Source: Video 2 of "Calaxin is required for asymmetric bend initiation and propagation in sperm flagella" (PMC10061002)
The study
The authors strip the membrane from sperm of the ascidian Ciona intestinalis (type A, C. robusta) with Triton X-100, load them with 1 mM caged ATP, and release ATP with a 150 ms UV flash, to film how flagellar bends form at low (pCa10) or high (pCa5) calcium. Calaxin is a calcium sensor bound to outer arm dynein; repaglinide is used to inhibit it.

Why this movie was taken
To film demembranated sperm treated with repaglinide (150 µM in the matching figure) at high calcium (pCa5) after ATP release. The file has no descriptive caption; the condition is inferred from the text, and other clips may be included. Phase contrast, ×20 objective, greyscale, no fluorescent marker. It opens with a title card. Recording was at 200 frames per second; playback appears slowed. The last frame's clock reads 00:00.74; whether zero is the flash is not stated. Scale bar length is not stated for the movie (20 µm in the figures).

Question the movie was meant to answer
What does the shape and movement of the flagellum do over time under this treatment?

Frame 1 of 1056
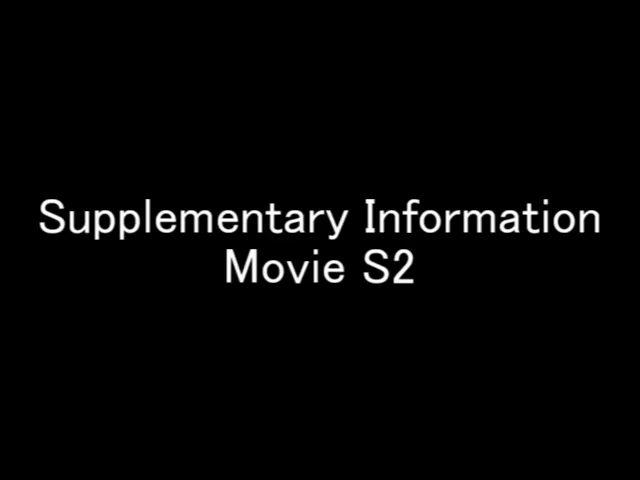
The system is the axoneme of an ascidian sperm: nine doublet microtubules around a central pair, running behind a small head. Outer and inner dynein arms hydrolyse ATP to slide neighbouring doublets. Because the doublets are anchored at the base and linked along their length, sliding becomes bending, and switching activity between the two sides of the axoneme makes alternating bends that travel toward the tip. In living Ciona sperm, calcium makes the waveform more asymmetric and turns the cell, as during chemotaxis toward the egg. Calaxin on the outer arm dynein is known to sense that calcium and help sustain the asymmetric bends (PMC4415241).

Triton has removed the membrane here, so ion pumps and channels no longer set calcium, and the buffer does. Without ATP the dyneins should hold the doublets in rigor until the UV flash releases ATP and starts sliding from near rest. Repaglinide, inferred for this movie, should block calaxin, so the test is whether bends still form, grow asymmetric and propagate when calcium is high but its sensor is impaired. Off-target effects of the drug could not be excluded from this movie alone.

The frame is only the title card, so no sperm or flagellar state can be read yet.

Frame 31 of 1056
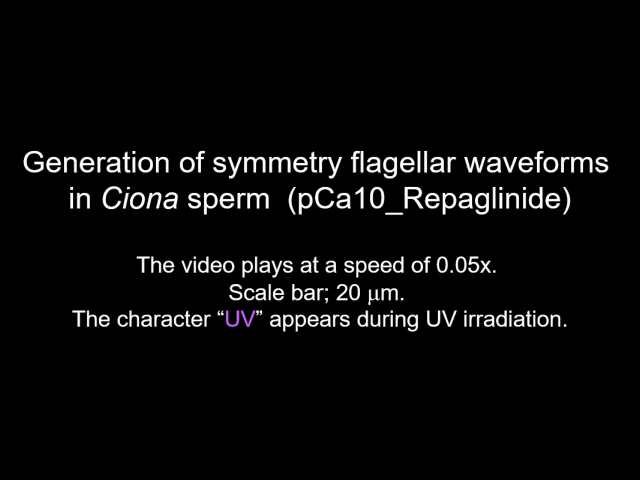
The sperm in the coming clip are in almost calcium-free buffer: the card says pCa10 with repaglinide, and a high-calcium clip may follow. At about 0.1 nM free calcium, calaxin should carry essentially no calcium, and the dyneins should receive little of the signal that biases bending to one side. Repaglinide here therefore acts mainly as a control: if the axoneme still starts and propagates bends, the drug has not simply poisoned dynein or the basic oscillator. That would make any defect at high calcium easier to attribute to calaxin, without proving it.

The card's "symmetry" waveforms are the authors' description, and no flagellum is visible yet. The UV label will mark when caged ATP is released, so the delay to the first bend can be read. Playback is at 0.05×, and the scale bar is 20 µm.

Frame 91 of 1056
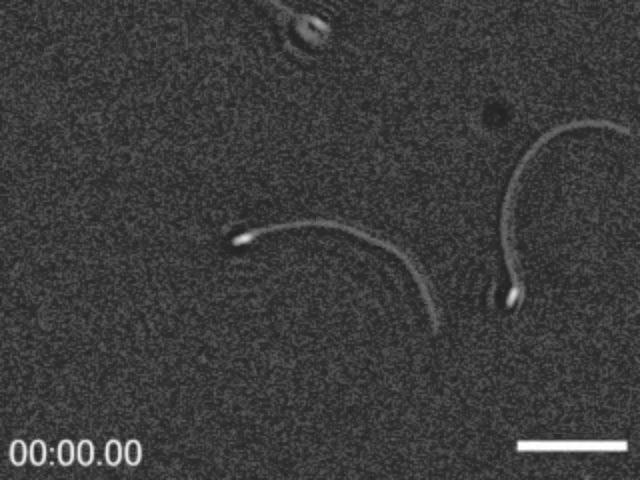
The axonemes are probably still waiting for ATP: the clock reads 00:00.00 and no UV label is showing, so this looks like the resting state before the flash. Without ATP, dyneins should stay bound to neighbouring doublets and lock the axoneme into whatever shape it had. One frame cannot show stillness, so rigor remains an inference.

That starting shape is not straight. The central flagellum, roughly 45 µm long, arcs to one side through about a right angle, curving most in its distal half, and its neighbour makes a similar arc. Followed from head to tip, both curve in the same sense. This may be built-in axonemal curvature or a bend frozen when ATP ran out; sticking to the glass could also contribute. With almost no calcium present, calcium-bound calaxin is an unlikely cause. Symmetry must therefore be judged from new bends added to this arc, not from the arc itself.

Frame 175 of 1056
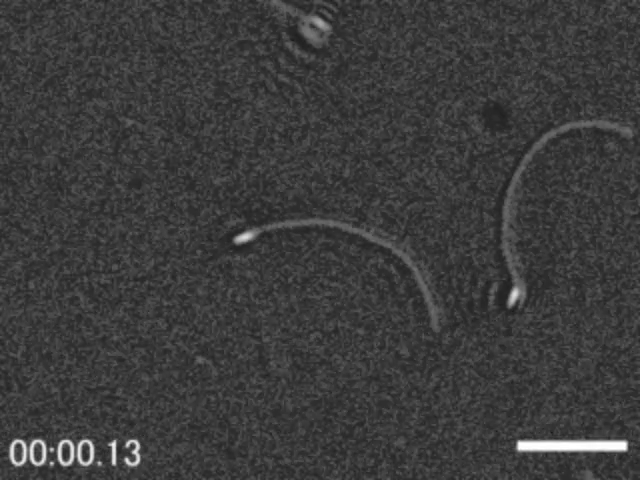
The axonemes stay at rest: from clock 0.00 to 0.13 s neither the central flagellum nor its neighbour forms or passes on a bend, and both keep their arcs to within the image noise. Living *Ciona* sperm beat 30 to 60 times per second (PMC4365479), so even a reactivated axoneme beating several times more slowly should have passed on at least one bend in this time.

This strengthens the earlier inference that the dyneins lack usable ATP, since any contaminating ATP is too little to drive visible oscillation. Dynein cross-bridges probably lock the doublets against sliding and hold each arc in place. The stillness alone cannot separate rigor from damaged axonemes or adhesion to the glass; a prompt start after the flash would argue against damage. No UV label has appeared, so this is best read as the pre-flash baseline and says nothing yet about repaglinide. Clock zero is therefore probably not the moment of ATP release.

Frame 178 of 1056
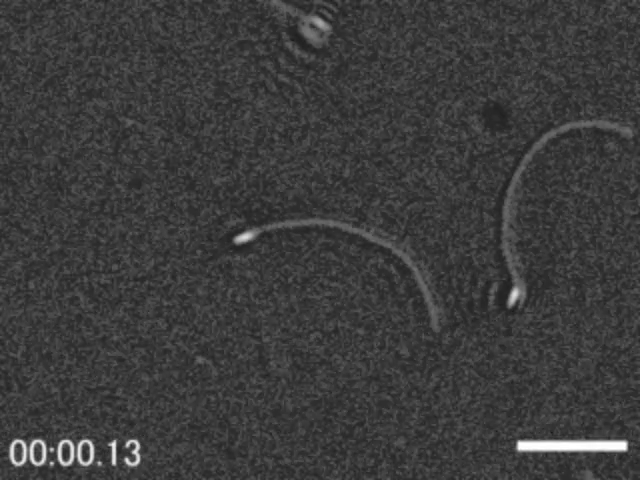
The axonemes remain at rest: the central flagellum and its neighbour keep the same arcs from base to tip, and neither head shifts. The clock still reads 0.13 s, and at this slowed playback the two frames are at most about one camera exposure (5 ms) apart. A beating flagellum would usually pass through only part of a cycle in that time, so this adds almost nothing to the evidence for rigor. No UV label has appeared, so there is still no sign that ATP has been released, and the effect of repaglinide remains untested.

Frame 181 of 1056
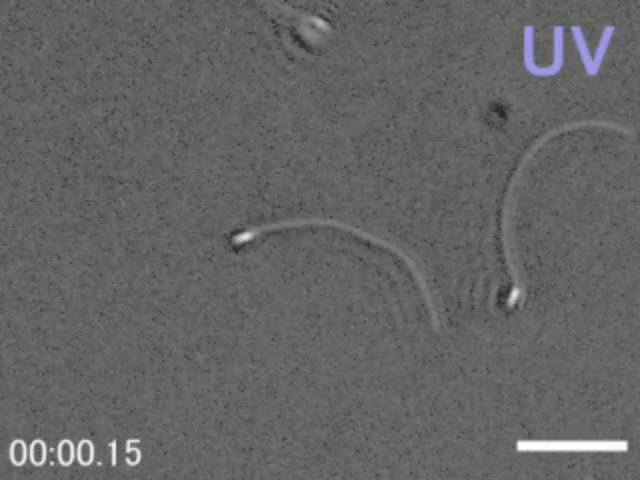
The axonemes have just begun to receive ATP but have not yet moved. The UV label first appears at clock 0.14 s, and by 0.15 s the central flagellum and its neighbour still hold their resting arcs, with no new bend at the base and no shift of either head. This confirms that clock zero is not the flash.

A lag is expected: the 150 ms flash should last until about 0.29 s, and caged ATP is known to need milliseconds or longer after absorbing light to free its ATP. Diffusion into a bare axoneme only about 0.2 µm wide should be fast, so the early limit is probably how much ATP has built up. Dyneins must then bind it, let go of the neighbouring doublet and build enough sliding to bend the axoneme. The brighter field and slightly sharper-looking arcs come from the added light. About 10 ms is too short to blame repaglinide for the stillness.

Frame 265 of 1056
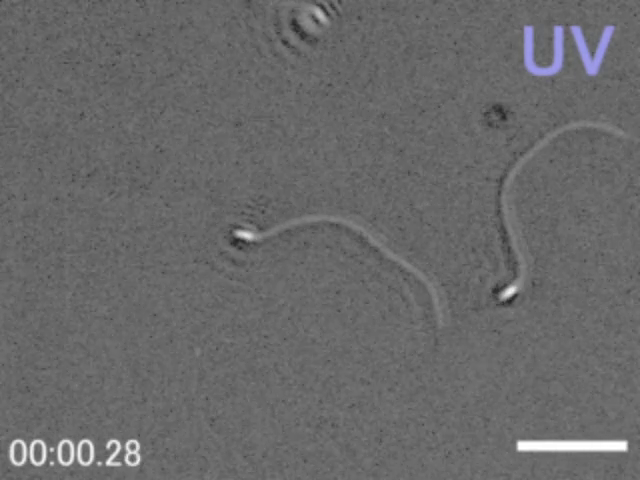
ATP has now set dynein sliding in motion, and both axonemes start to bend about 0.1 s after the UV label appeared. They keep nearly their resting arcs until about 0.24 s, then change clearly by 0.26 s and more strongly by 0.28 s. At the base of each, a new bend grows opposite to the old arc and swivels the head. Farther out, the arc breaks into tighter bends separated by a straighter stretch, and in the central sperm the distal curvature shifts toward the tip.

This prompt start argues against damage or firm adhesion and supports ATP-starved rigor. The lag probably reflects ATP building up until enough cross-bridges release. The straightening far from the base may reflect sliding transmitted along the doublets, or local dynein activity. Repaglinide at pCa10 therefore leaves bend initiation possible. With the basal bend still forming, neither its propagation nor the beat's symmetry can be judged yet.

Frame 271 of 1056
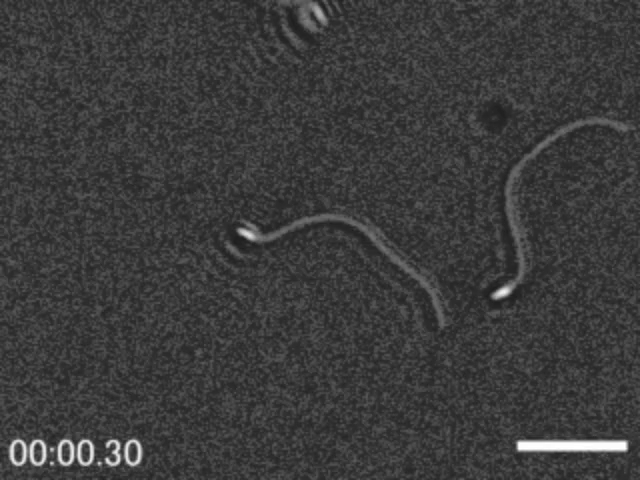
Both axonemes go on building their first basal bend after the flash ends, so sliding now runs on ATP already freed. The UV label is gone by 0.29 s, matching a 150 ms flash. From 0.28 to 0.30 s the curve just behind each head tightens, still opposite to the old arc, and both heads tilt further. Unequal dynein-driven sliding between the two sides of the axoneme, resisted where the doublets are anchored at the base, probably concentrates curvature there and turns the free head.

Farther out, the neighbour's next bend, of opposite sense, moves slightly away from the head, while the central sperm's bends barely shift. Living *Ciona* sperm, at 30 to 60 beats per second (PMC4365479), would cover most of a beat in 20 ms, so this start is slow, probably because ATP is still limiting or many cross-bridges remain in rigor; a repaglinide effect cannot be excluded. The basal bend has not yet reversed or clearly travelled, so the beat's symmetry remains open.

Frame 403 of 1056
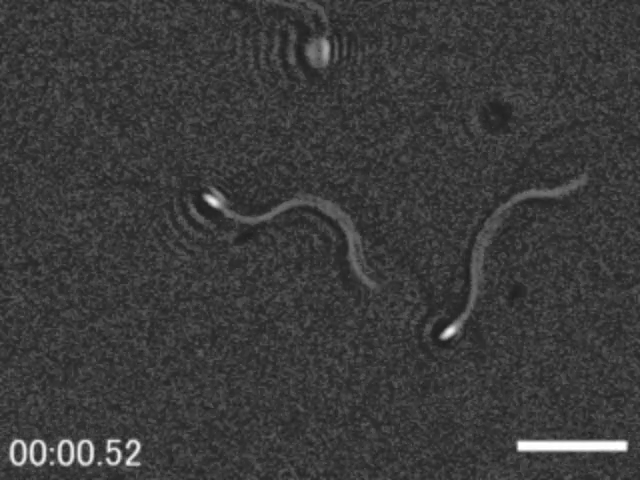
Both axonemes have gone from a single growing bend to a sustained, propagating beat, so dynein activity is now switching between the two sides. In the central sperm the first basal bend peaks near 0.33 s, reaches mid-flagellum by 0.37 s and the distal part by about 0.40 s, as opposite bends form behind it. Bends of the same sense re-form behind the head about every 0.09 to 0.10 s, so the axoneme beats roughly 10 to 11 times per second. The quicker cycling after the slow start fits cross-bridges being released from rigor as ATP built up.

The beat also drives the sperm: both move head-first, by roughly 10 µm, and a third swims further into view, so adhesion was not holding them. Bends now alternate along the shaft, but mid-flagellar bends in the sense of the old arc turn about 105°, against about 75° for the opposite ones. Part of the resting curvature therefore persists as a mild bias on an otherwise two-sided beat. Repaglinide at pCa10 leaves dynein sliding, switching and bend propagation working, but a partial effect would need an untreated control.

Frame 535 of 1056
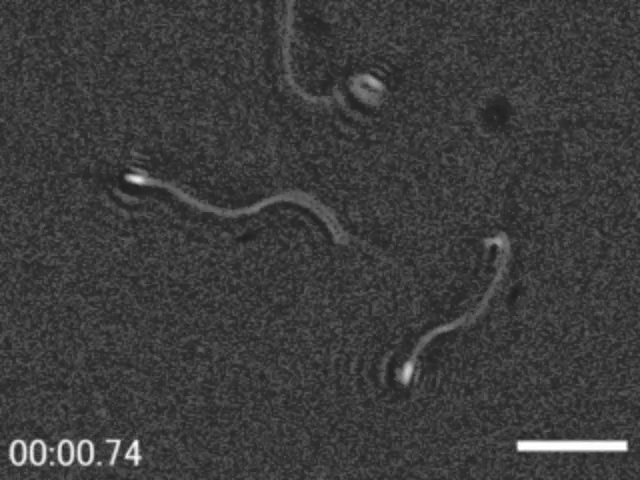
The axonemes keep beating about 0.45 s after the flash ended, so the released ATP still supports dynein sliding and side-to-side switching. In the central sperm, a bend just behind the head at 0.59 s lies at mid-flagellum by 0.63 s and distally by 0.66 s, while the opposite bend grows behind it. Each new bend of the same sense follows about 0.09 to 0.10 s after the last, so the axoneme still beats 10 to 11 times per second.

Those travelling bends push on the fluid and carry the central sperm about 15 µm head-first in 0.22 s, roughly 65 µm/s. Its head swings side to side around a nearly straight path. Bends in the sense of the resting arc still turn more than the opposite ones, about 80° against 57°, so the beat at pCa10 is only mildly biased, though just a short path is seen. The neighbour and third sperm also advance. The neighbour's flagellum looks shortened with a bright, hooked tip, probably because it bends or rolls out of the focal plane, so its symmetry is harder to judge. Repaglinide has not stopped sustained, propulsive beating.

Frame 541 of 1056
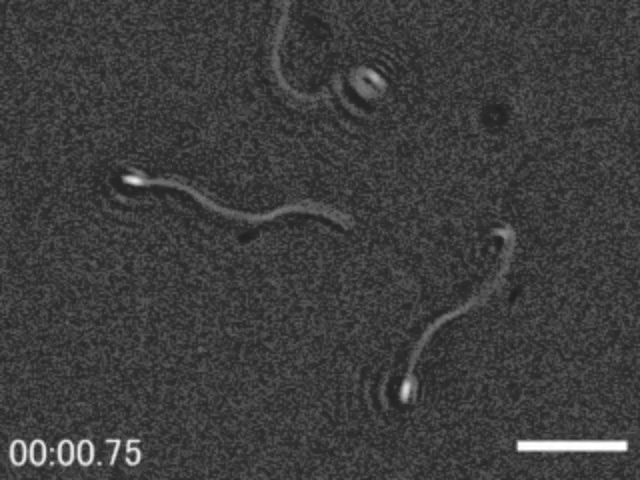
The axonemes pass their bends toward the tip within this roughly 10 ms, as dynein activity moves along each side of the shaft. In the central sperm, the mid-flagellar bend moves about 4 to 5 µm tipward, at the fast end of its travel: over whole beats bends average about 340 µm/s. With successive opposite bends about 16 µm apart, the wave is roughly 32 µm long, and this average speed gives 10 to 11 beats per second, matching the interval between successive bends.

Behind its head a new bend grows, while the bend nearest the tip flattens, probably because free doublet ends let sliding relax there. The neighbour's proximal bend also moves away from the head and opens out, and its head surges about 3 µm forward. That is far faster than the average advance of the central sperm, so it likely reflects one phase of the stroke. Calcium-free calaxin with repaglinide still permits brisk propagation, but this fraction of a beat cannot settle symmetry.

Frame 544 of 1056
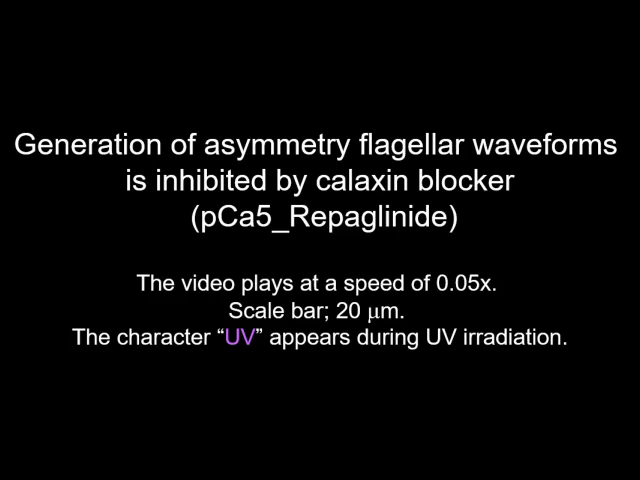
The system changes here from nearly calcium-free buffer to about 10 µM free calcium (pCa5), still with repaglinide, so the clip the background led us to expect comes second. This is presumably a fresh preparation, not the same axonemes responding to added calcium. At this level calaxin should bind calcium and, in other *Ciona* work, it slows outer-arm dynein sliding so that strongly asymmetric bends can propagate. If repaglinide blocks that step, the axoneme might beat nearly symmetrically, or form a lopsided bend that fails to travel. Other calcium sensors, such as calmodulin, could still act.

The pCa10 sperm started and propagated bends with the drug present, so a failure now would point less to general dynein poisoning. Attributing it to calaxin still needs untreated pCa5 sperm. The card's "inhibited" is the authors' conclusion; no flagellum is visible yet to test it.

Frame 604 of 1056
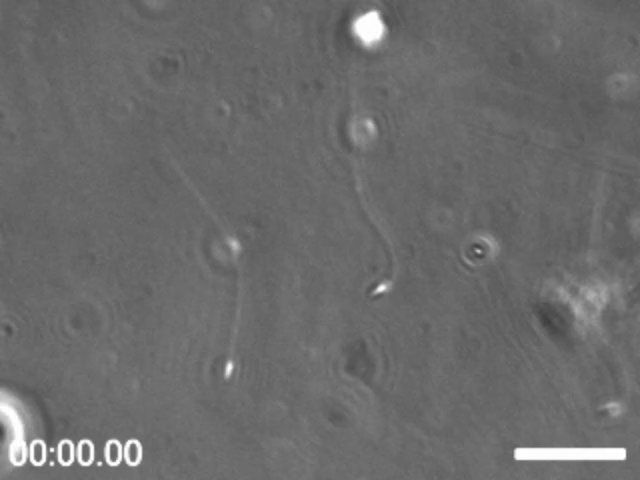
The axonemes are now in about 10 µM calcium but probably still lack usable ATP: the clock reads 00:00.00 and no UV label is present. Calaxin should already be holding calcium, unless repaglinide prevents its response, yet without ATP turnover dyneins cannot slide the doublets to express that signal. Rigor is an inference, since one frame cannot show stillness.

The resting shapes differ from the pCa10 arcs. The central axoneme, again about 45 µm long, curves sharply just behind its head, then gently the opposite way before running nearly straight to a large bright aggregate that lies over or beside its tip. The neighbour is almost straight along its proximal half and turns near mid-length, where a bright body lies that could be debris or a second sperm's head. Such variety fits bends frozen as ATP ran out better than one calcium-set shape, although adhesion could contribute. The central sperm's starting curve must therefore not be mistaken for a calcium-driven asymmetric bend; the test is what forms after the flash.

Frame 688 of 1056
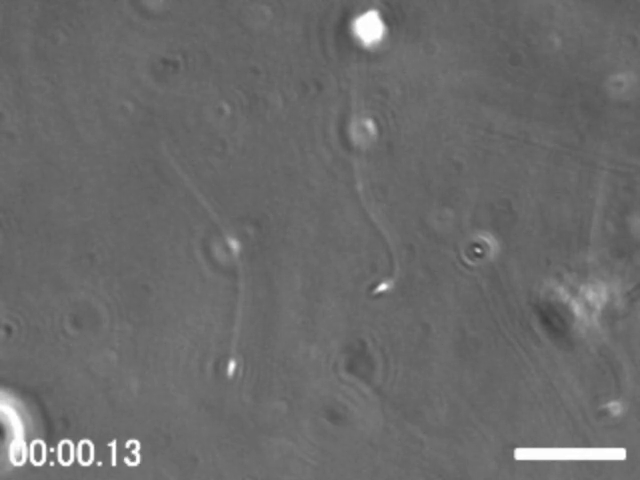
The axonemes stay at rest in high calcium: over 0.13 s neither the central flagellum nor its neighbour forms or passes on a bend, and the central one keeps its sharp curve behind the head. No UV label has appeared, so this is again the pre-flash baseline. Any calcium held by calaxin, or by another sensor, therefore causes no visible beating here while ATP is scarce, as expected if dyneins hold the doublets in rigor.

The neighbour's head creeps sideways by only about 0.5 µm, and the central head by about 0.2 µm in a similar direction. Such slow movement without a new bend is probably passive, from fluid drift or thermal motion, and suggests neither head is firmly stuck. The bright body at the neighbour's mid-length, and another on the central flagellum's distal part, stay put. If they tether those axonemes, they could hinder bend travel independently of repaglinide, so any later failure to propagate needs that caution.

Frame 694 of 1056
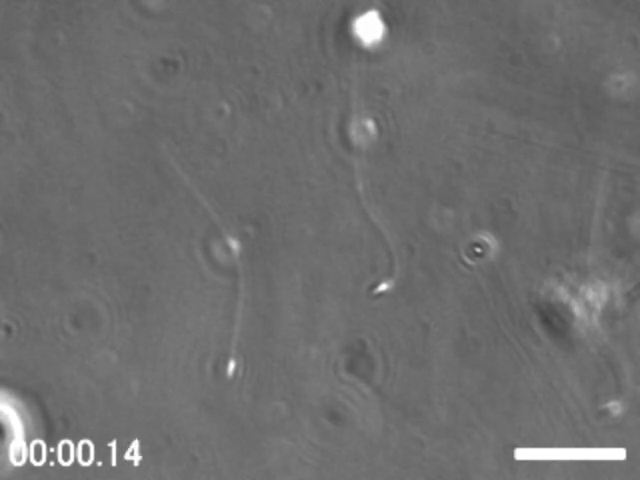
The axonemes remain at rest in high calcium. Over roughly 10 ms, to clock 0.14 s, the central flagellum keeps its sharp curve behind the head and its neighbour keeps its mid-length turn, with no new bend at either base and no further head drift that can be told from noise. So short a step adds little to the evidence for rigor, since even an active axoneme beating 10 to 11 times per second, as at pCa10, would cover only about a tenth of a cycle.

No UV label has appeared, although the pCa10 clip first showed it at this clock reading, so the flash is probably imminent. Until ATP is released, the dyneins cannot reveal whether calcium, calaxin or repaglinide has altered their sliding. These shapes are therefore the baseline for timing and judging the first bend.

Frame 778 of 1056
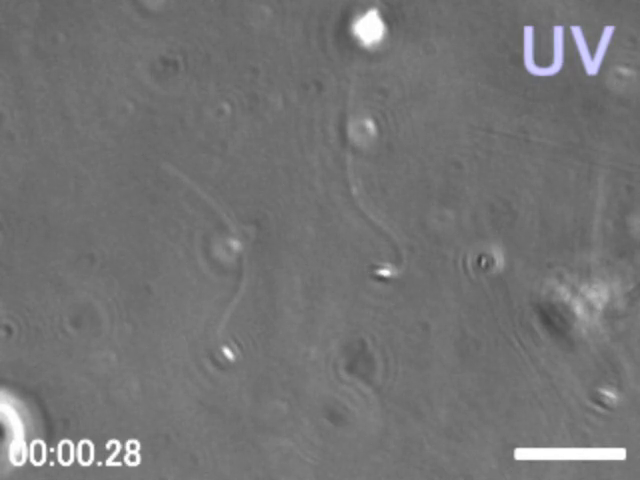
ATP released by the flash, whose label appears at 0.15 s, now sets dynein sliding in high calcium too. Both axonemes hold near-resting shapes until about 0.21 s, bend clearly by 0.24 s and strongly by 0.26 to 0.28 s. This lag of about 0.06 s is shorter than the 0.09 to 0.10 s at pCa10, so calcium plus repaglinide does not delay initiation. High calcium may hasten it, but the preparations and ATP release could also differ.

In the central sperm, the sharp curve behind the head tightens in its original sense, rotating the head, while the opposite curve farther out deepens. The neighbour's straight proximal part forms a new basal bend, opposite to its mid-length turn, which also grows. Basal sliding probably builds both pairs of opposing bends together, because anchored doublets turn sliding into curvature.

Both flagella shift sideways past bright bodies that stay put, weakening my tethering concern. The basal bends have grown but not clearly travelled, and whether they propagate or reverse symmetrically will be the test of calaxin inhibition.

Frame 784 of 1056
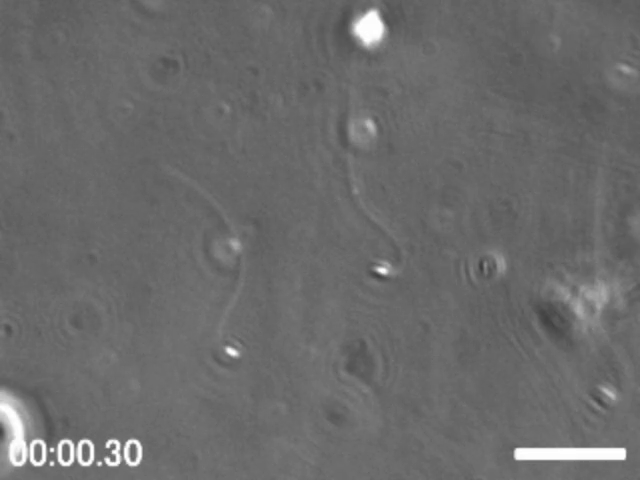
Dynein sliding continues at the base of both axonemes as the flash ends: the UV label is still present at 0.29 s and gone by 0.30 s, so later movement must run on ATP already released. Over these 10 to 20 ms the neighbour's head rotates by about 20° as its basal bend tightens, while the central head tilts by only about 7°, its sharp bend staying just behind it; each head shifts by only about 0.6 µm.

Farther out, the neighbour's mid-length bend spreads toward the tip, curving its distal part further. That bend was already there at rest, so its spread may be sliding transmitted along the doublets rather than propagation of a newly made bend. The central sperm's opposite bend barely moves.

This resembles the slow start at pCa10, probably because ATP is still building up and rigor cross-bridges are still letting go. Neither basal bend has travelled or reversed, so this interval is too short to show a calaxin-related failure.

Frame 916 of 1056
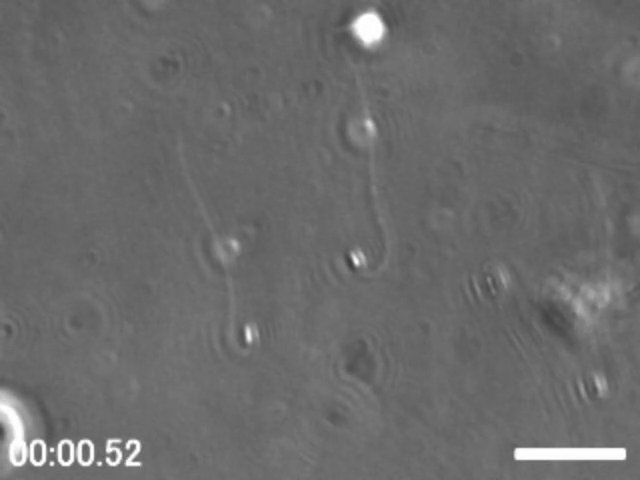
Dynein sliding in high calcium keeps enlarging one basal bend in each axoneme, then stalls without making a beat. From 0.30 s the bends close into hooks, by about 0.37 s in the central sperm and 0.40 s in its neighbour, turning the heads back beside their flagella, while the opposing bends farther out open until the shafts are nearly straight. From 0.40 to 0.52 s the hooks hold almost the same shape just behind the heads. Neither travels to the tip nor is replaced by an opposite bend, and each head has moved only about 5 µm. Two out-of-focus sperm nearby also shift a few micrometres and then stop.

The pCa10 axonemes were beating and swimming by this time after the flash, so ATP shortage or general dynein poisoning is unlikely. Dynein probably stays biased to one side until doublet elasticity balances it, perhaps like the quiescence of sea urchin sperm models, though that needs over 100 µM calcium (PMC4415241). In the paper's companion clip, pCa5 sperm given only solvent (DMSO) form similar basal bends that travel to the distal flagellum within about 0.05 s. The arrest therefore fits calaxin being needed to propagate calcium-induced bends. Both shafts sweep across the bright bodies, so tethering there is unlikely, though the central tip may still be held.

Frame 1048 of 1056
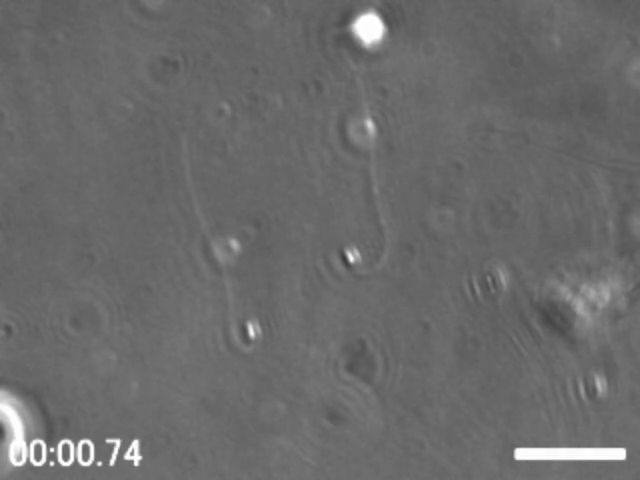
Both axonemes remain arrested in high calcium: from 0.52 to 0.74 s each keeps its hook just behind the head, and no bend reverses, travels along the shaft or replaces it. At the 10 to 11 beats per second seen at pCa10 this would have covered about two cycles. The heads creep less than about 1 µm: the central hook opens slightly, the neighbour's head turns about 7° further, and its distal part curves only a little more. The two out-of-focus sperm also stay nearly still. That slow yielding is probably small sliding adjustments or elastic relaxation, not a beat.

The arrest is probably a standing balance in which one-sided dynein pull meets elastic resistance, although late ATP depletion could also lock the shape. The hooks curl in opposite senses in this view, so if calcium biases the same doublets in both, one cell presumably lies flipped over.

Repaglinide thus spares beating at pCa10 but accompanies formation of a bend that fails to propagate at pCa5, where DMSO-treated sperm in the companion clip keep propagating bends. This fits impaired calaxin, but few sperm and possible off-target effects leave that unproven.

